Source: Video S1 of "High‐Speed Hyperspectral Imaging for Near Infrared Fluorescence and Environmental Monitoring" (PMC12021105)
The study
The authors build HyperNIR, a tunable polarization filter placed in front of a near-infrared camera. Three images (sine-filtered, cosine-filtered, unfiltered) give each pixel a position (G, S) in a 2D "phasor" plot that summarises its spectrum. They test it on fluorophores, plastics and plants.

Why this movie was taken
To try label-free reflectance imaging of water in a living leaf; water absorbs strongly near 1450 nm. One leaf of a pepper plant (Capsicum annuum), left unwatered for days, is filmed for about 2.5 h; the plant is watered (about 40 mL) at about 61 min. No dye is used. Panels: VIS, webcam view; NIR, monochrome intensity; Phasor, all leaf pixels, colour = pixels per bin (log scale); HyperNIR, colour = normalized rate of change of each pixel's phasor distance from its position in the first 5 min (blue 0, red 1; slope fitted over 10 min). Background is masked. Clock in h:min:s; acquisition 0.2 hyperspectral frames per second. Printed scale bar 1 mm.

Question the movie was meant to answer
Does the leaf's near-infrared spectral signal change during the recording, and if so where and when?

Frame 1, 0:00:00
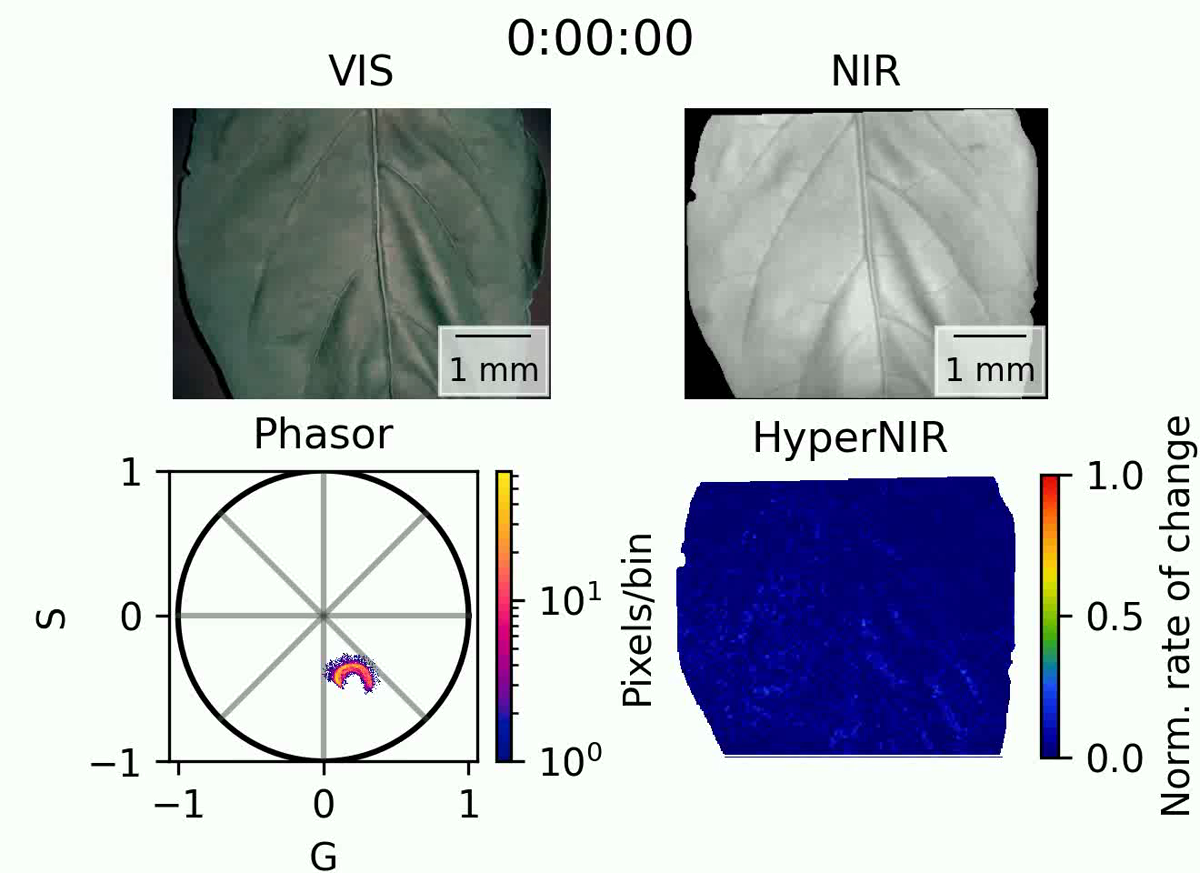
This pepper leaf is a water-transport surface that has been short of supply for days. Xylem in the midrib and lateral veins, both visible here, normally carries water from the roots into finer veins. From there it passes into the mesophyll, whose cells hold most of the blade's water, and evaporates into the air spaces and out through stomata. That loss creates the tension that pulls more water up. In droughted plants generally, xylem tension rises, mesophyll cells lose turgor, and abscisic acid helps close the stomata, slowing both water loss and photosynthesis.

Watering at about 61 min will test whether restored root supply reaches this blade and alters its reflectance, to which water contributes by absorbing near 1450 nm. Turgor-driven changes in blade angle or air spaces could alter it too.

For now the leaf is close to steady: its rate of change is near zero almost everywhere, with faint flecks in the blade and along some interveinal folds, probably noise or slight movement. Its pixels form one compact phasor arc, so the tissue is spectrally similar but not uniform. The blade is still spread, with some folding beside the midrib; turgor cannot be judged from that alone. Low rate means little change, not low water content.

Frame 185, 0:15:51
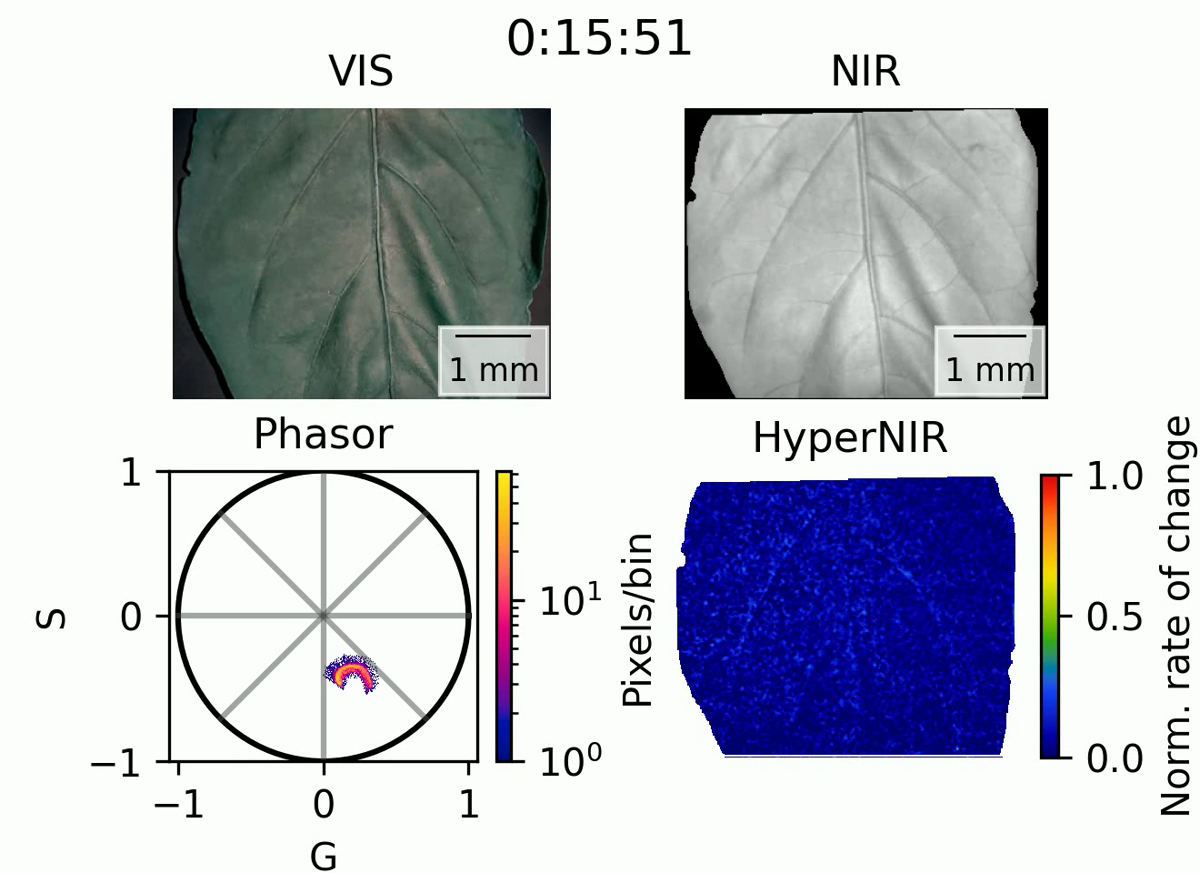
The still unwatered leaf stays close to steady, but a weak, slow drift is under way that probably reflects continuing water loss. In the rate map the early flecks along the interveinal folds fade within the first several minutes. From about 8–10 min, low rates begin to trace a lateral vein on one side, then the midrib and a lateral vein on the other, over scattered speckle across the blade. Even there the rate stays far below the top of the scale, and the phasor arc hardly moves.

The blade's shading also shifts slowly in one direction in both the visible and NIR views, and mean NIR brightness creeps up by about 0.1%. That suits transpiration outpacing root supply: tissue with less water absorbs less infrared light (in spruce needles, 1550 nm reflectance rises as water falls, PMC5853165), and shrinking or sagging tissue changes its tilt. A slow settling of the leaf or drift in lighting could look similar. Whatever the cause, this drift precedes watering and belongs to the baseline.

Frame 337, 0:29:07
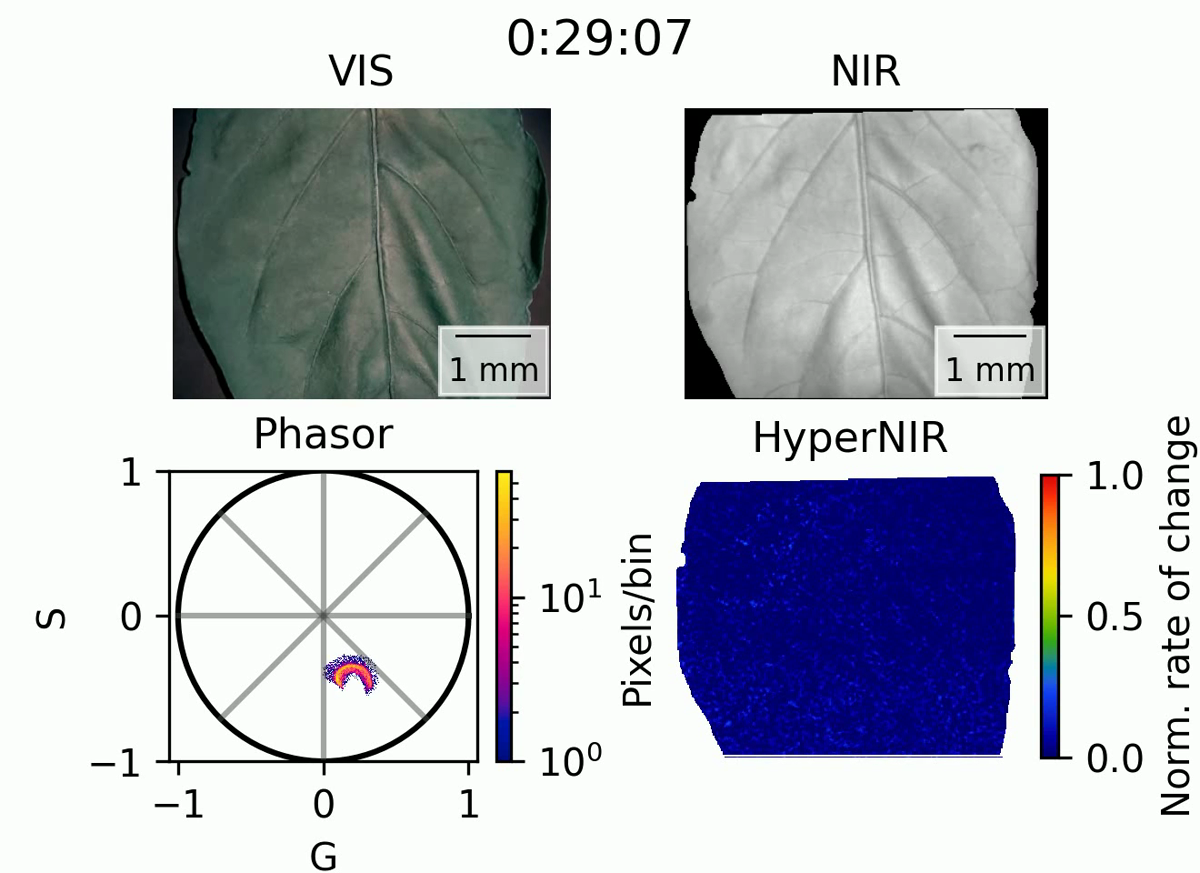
The thirsty leaf's rate map falls nearly silent, yet the leaf probably goes on drying slowly. Until about 27 min, low rates kept tracing the lateral veins, and from about 24 min they were strongest toward the leaf base, where these veins leave the midrib. By 0:29:07 the veins no longer stand out and only sparse flecks remain, while the phasor arc looks unchanged.

The slow shift in blade shading, seen in both the visible and NIR views, keeps its direction through this quiet spell, with no sign of reversing. Steady water loss from veins and mesophyll could therefore be continuing below what the rate map resolves. The silence came within about two minutes, faster than a 10 min fit would normally register, so it more likely comes from noise in the fit or a slight lighting change than from the whole blade halting at once. A watering response must exceed this fluctuating baseline.

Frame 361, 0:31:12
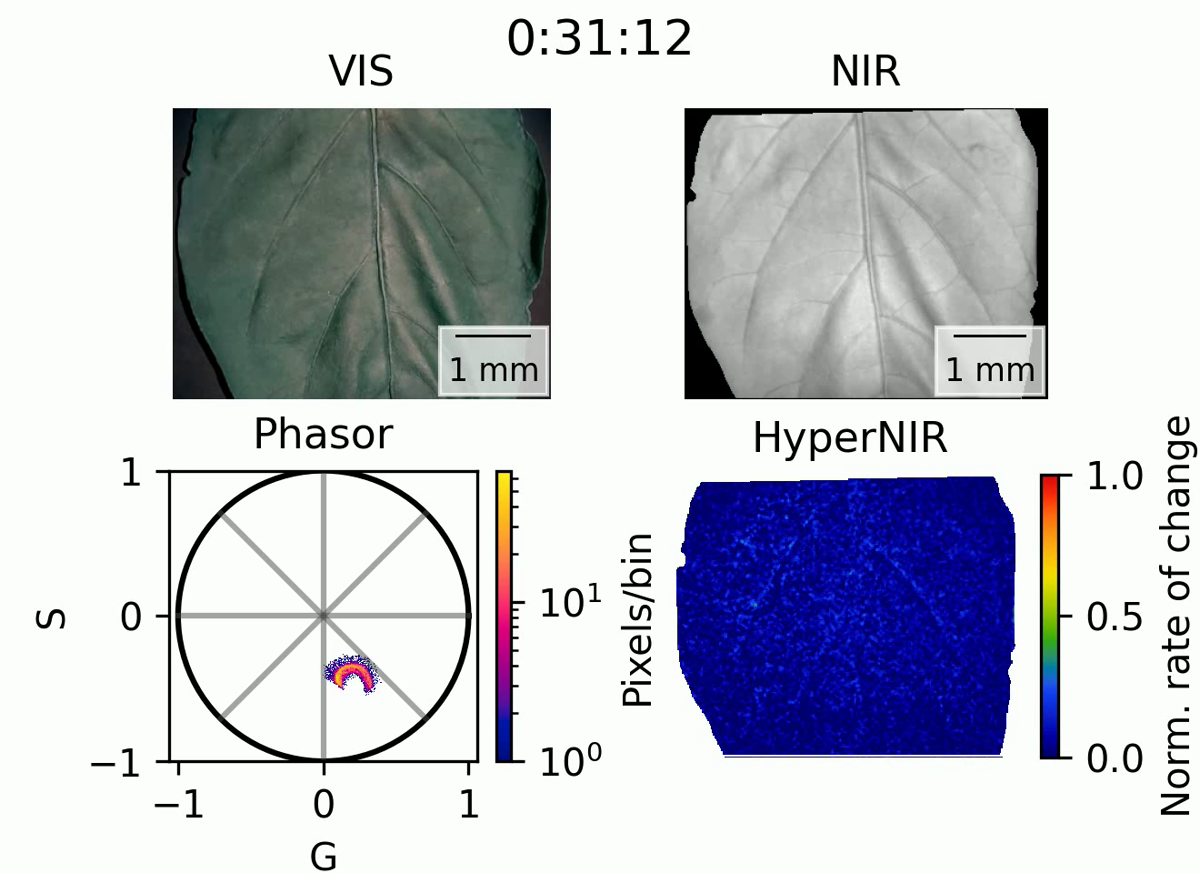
The leaf's weak vein-aligned signal has come back about half an hour before watering, so its disappearance at 0:29:07 was a gap in the rate map rather than an end to the drift. The map stays quiet until about 0:29:30. Low rates then spread through the blade as speckle, and by 0:31:12 they again trace a lateral vein on each side and, faintly, the midrib, most clearly toward the leaf base. They remain near the bottom of the scale, and the phasor arc holds.

Veins and blade brighten together within about two minutes, which favours a shared cause such as a lighting change or fit noise for the fluctuation itself. Veins probably stand out because their compact tissue, with few air spaces, reflects differently from mesophyll. Underneath, the blade's shading drifts on in the same direction as before, so slow water loss or sagging remains plausible. Stomatal oscillations are known in some stressed plants, but one gap in the map cannot establish a rhythm.

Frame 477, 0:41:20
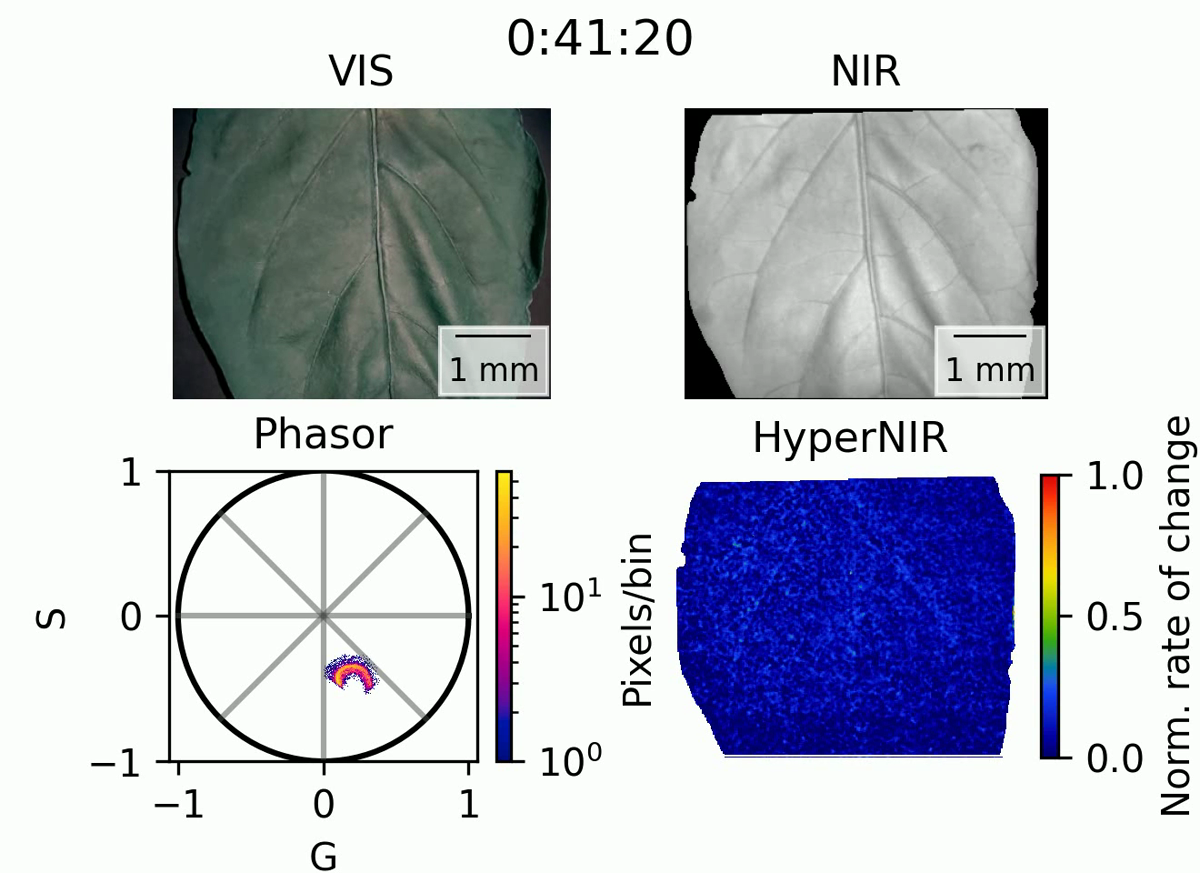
The unwatered leaf is still drifting only slightly, but the rate signal is now spread more through the blade and is less confined to the veins. After a brief dip near 0:32:45, rates along the midrib and the lateral vein on each side strengthen by about 0:34:35, then lose contrast after about 0:38. By 0:41:20 diffuse low-rate speckle fills much of the interveinal tissue, more on one half of the blade and around the midrib. One lateral vein is still faintly traced, while the most distal strip stays quieter. The phasor arc holds.

The blade's shading meanwhile keeps shifting at about its earlier pace, with no step to match these swings. That steady change fits slow water loss from mesophyll and slight sagging. The rise and fall of the map is harder to assign to the leaf; noise or slight uneven lighting may modulate it. With watering still about 20 min away, none of this can be a rehydration response.

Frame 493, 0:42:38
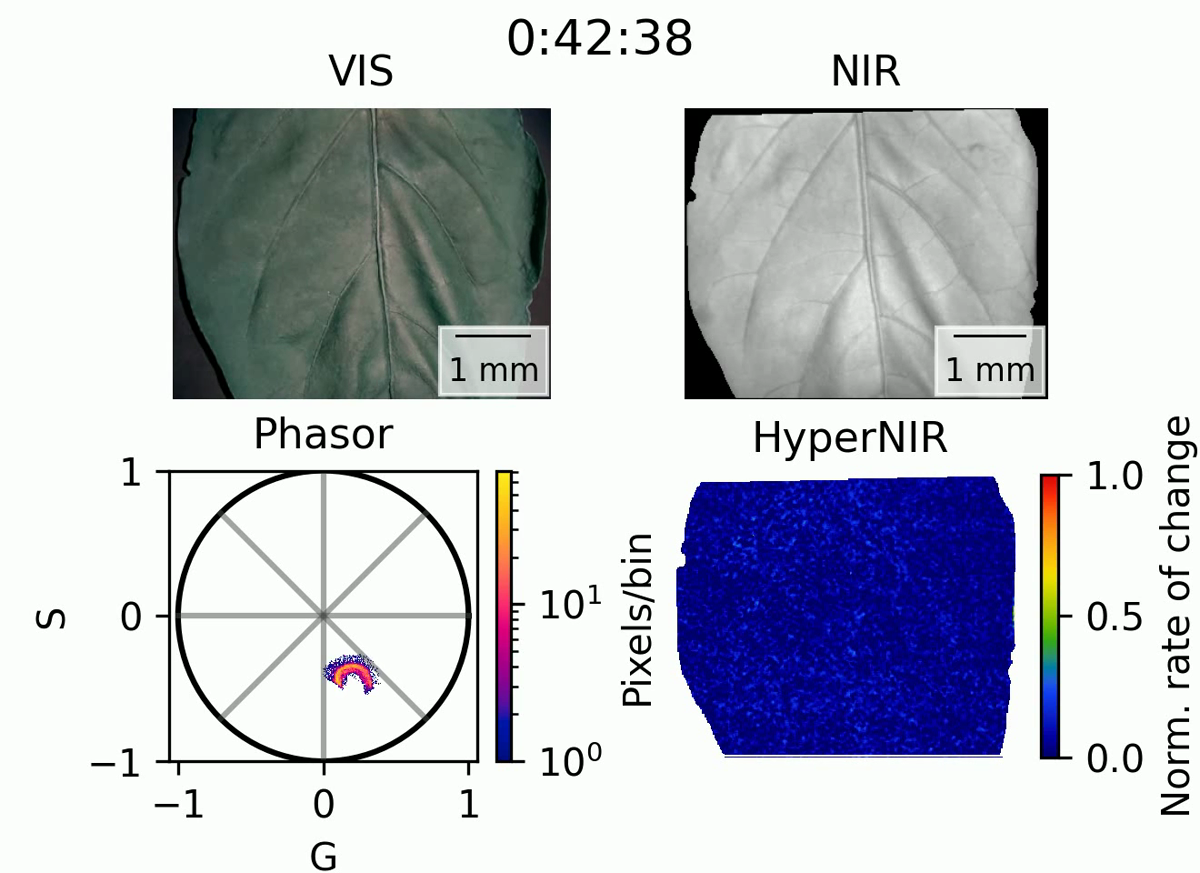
The unwatered leaf's rate signal weakens but does not vanish: over about 80 seconds the diffuse drift loses roughly two fifths of its strength, still some 18 min before watering. Interveinal tissue fades first, leaving one lateral vein faintly traced until about 0:42:23. By 0:42:38 the speckle is sparser and slightly denser toward the leaf base, at about the same level as a quarter of an hour into the movie and well above the quiet spell at 0:29:07. The phasor arc holds.

Such a quick drop, inside a 10 min fit, is hard to explain by the mesophyll changing its water balance across the whole blade. Fit noise or a slight lighting change is more likely. The slow shift in shading shows no reversal, so gradual water loss may simply be continuing beneath the fluctuation. Together with the gap at 0:29:07, this shows that the rate baseline rises and falls without watering, but the irregular spacing gives no good evidence of stomatal oscillation.

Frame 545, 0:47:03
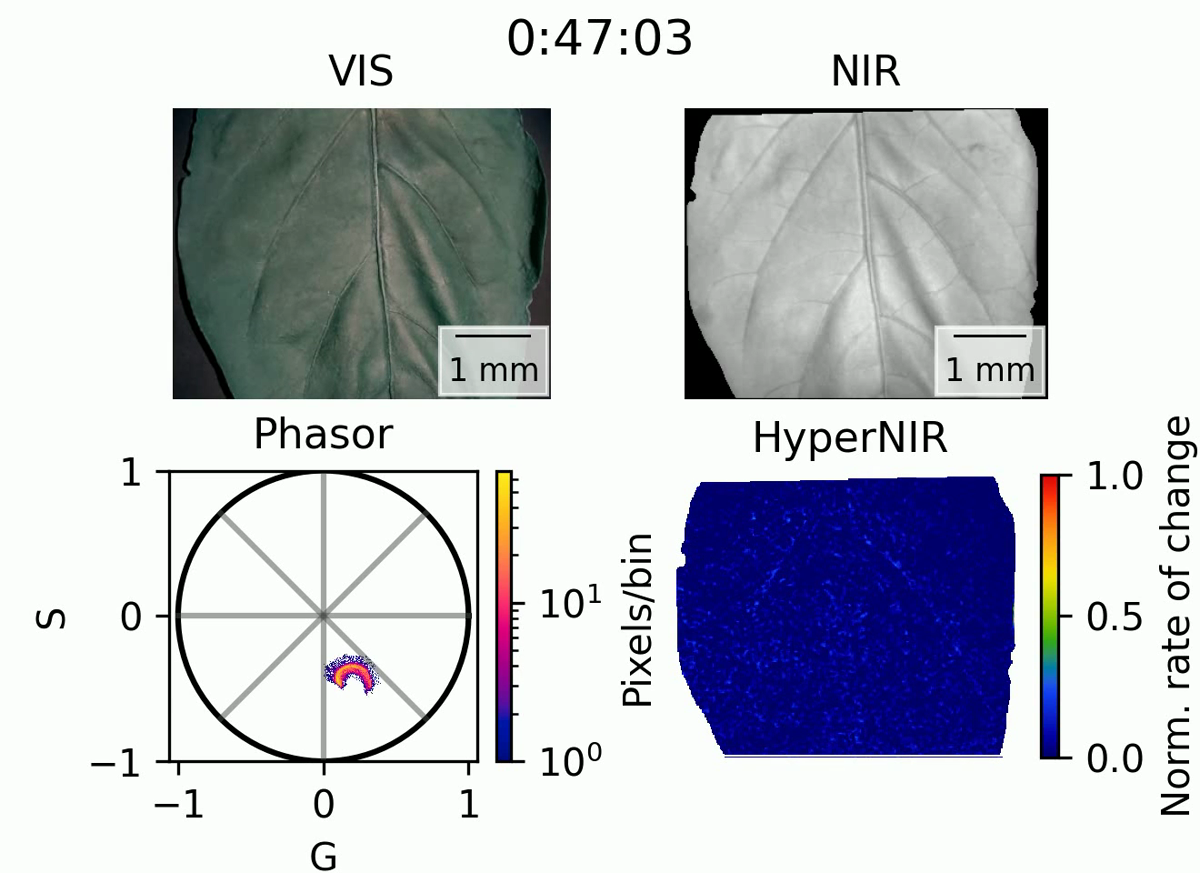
The unwatered leaf's rate signal rises slightly once more and then quiets, with its lateral veins staying detectable longer than the mesophyll between them. Low-rate speckle strengthens a little by about 0:44:12, when a lateral vein on each side is traced, and it is still present at 0:44:59. By 0:45:45 the interveinal tissue has largely quieted, and at 0:47:03 only faint, broken vein traces and sparse flecks remain. The phasor arc holds.

The leaf itself does not quiet with the map. Its shading goes on shifting in the same direction at an undiminished pace, in line with slow water loss and sagging. The map's fluctuation is therefore probably shared noise or lighting laid over a small steady change, with veins showing best because they are sharp optical edges. About 14 min before watering, the mesophyll's drying, if that is what this is, is too slow for the rate map to follow.

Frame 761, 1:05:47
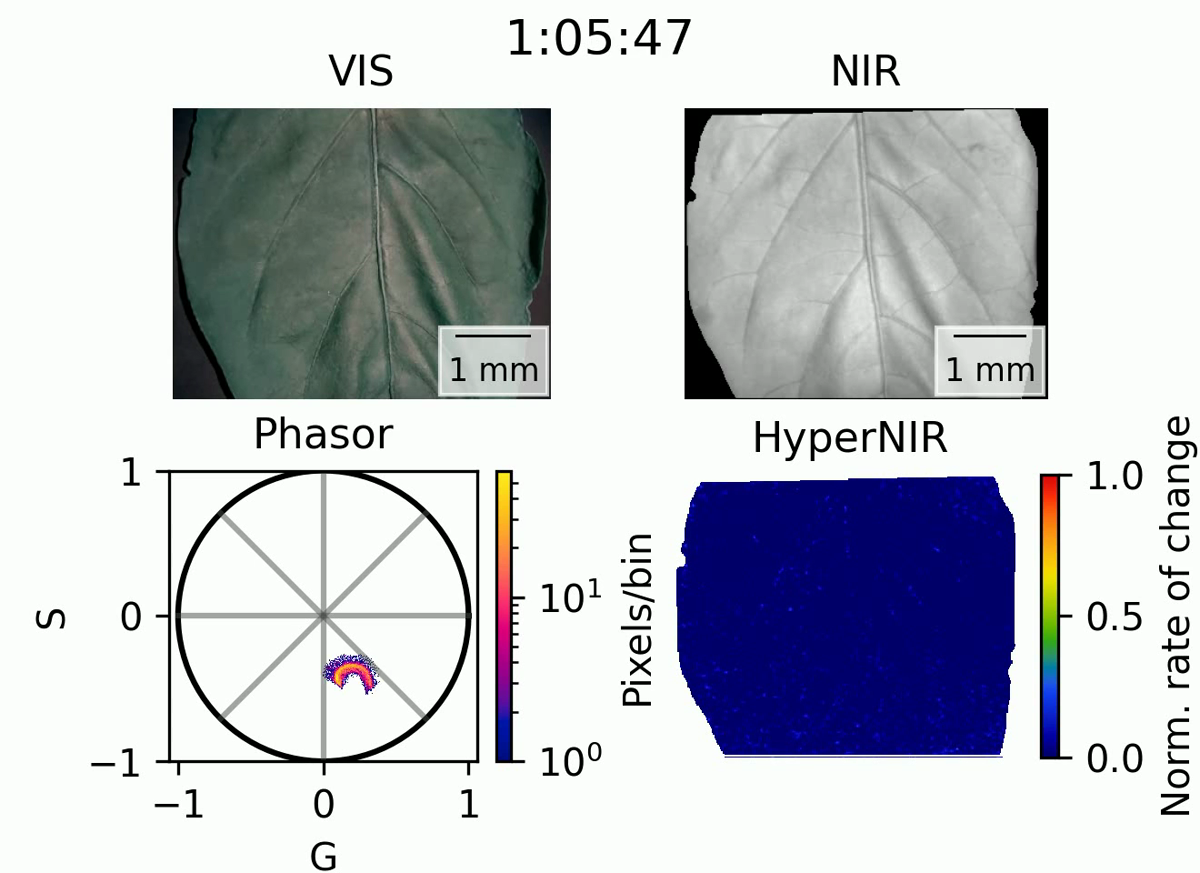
About five minutes after watering, the leaf has stopped its slow drift, though no rehydration response shows in the rate map. Faint lateral-vein traces at 0:50:11 lose contrast by 0:53:18, sparse flecks persist mainly in the distal half around 0:59:32 and 1:02:39, and by 1:05:47 the map is at its quietest. That fading began before watering, so it cannot be credited to restored supply.

The blade's shading tells more. In both visible and NIR views it goes on drifting until about the hour, then levels off and stays flat to 1:05:47. The halt falls so close to watering that easing xylem tension is a plausible cause, but it may begin a minute or two earlier, so coincidence is not excluded. A fast effect is possible: in maize, leaf xylem pressure changes rapidly with soil water potential (PMC3711007). Mesophyll refilling should lag, because water must wet the soil, cross the root and leave the veins. The 10 min fit would also dilute a response that has just begun.

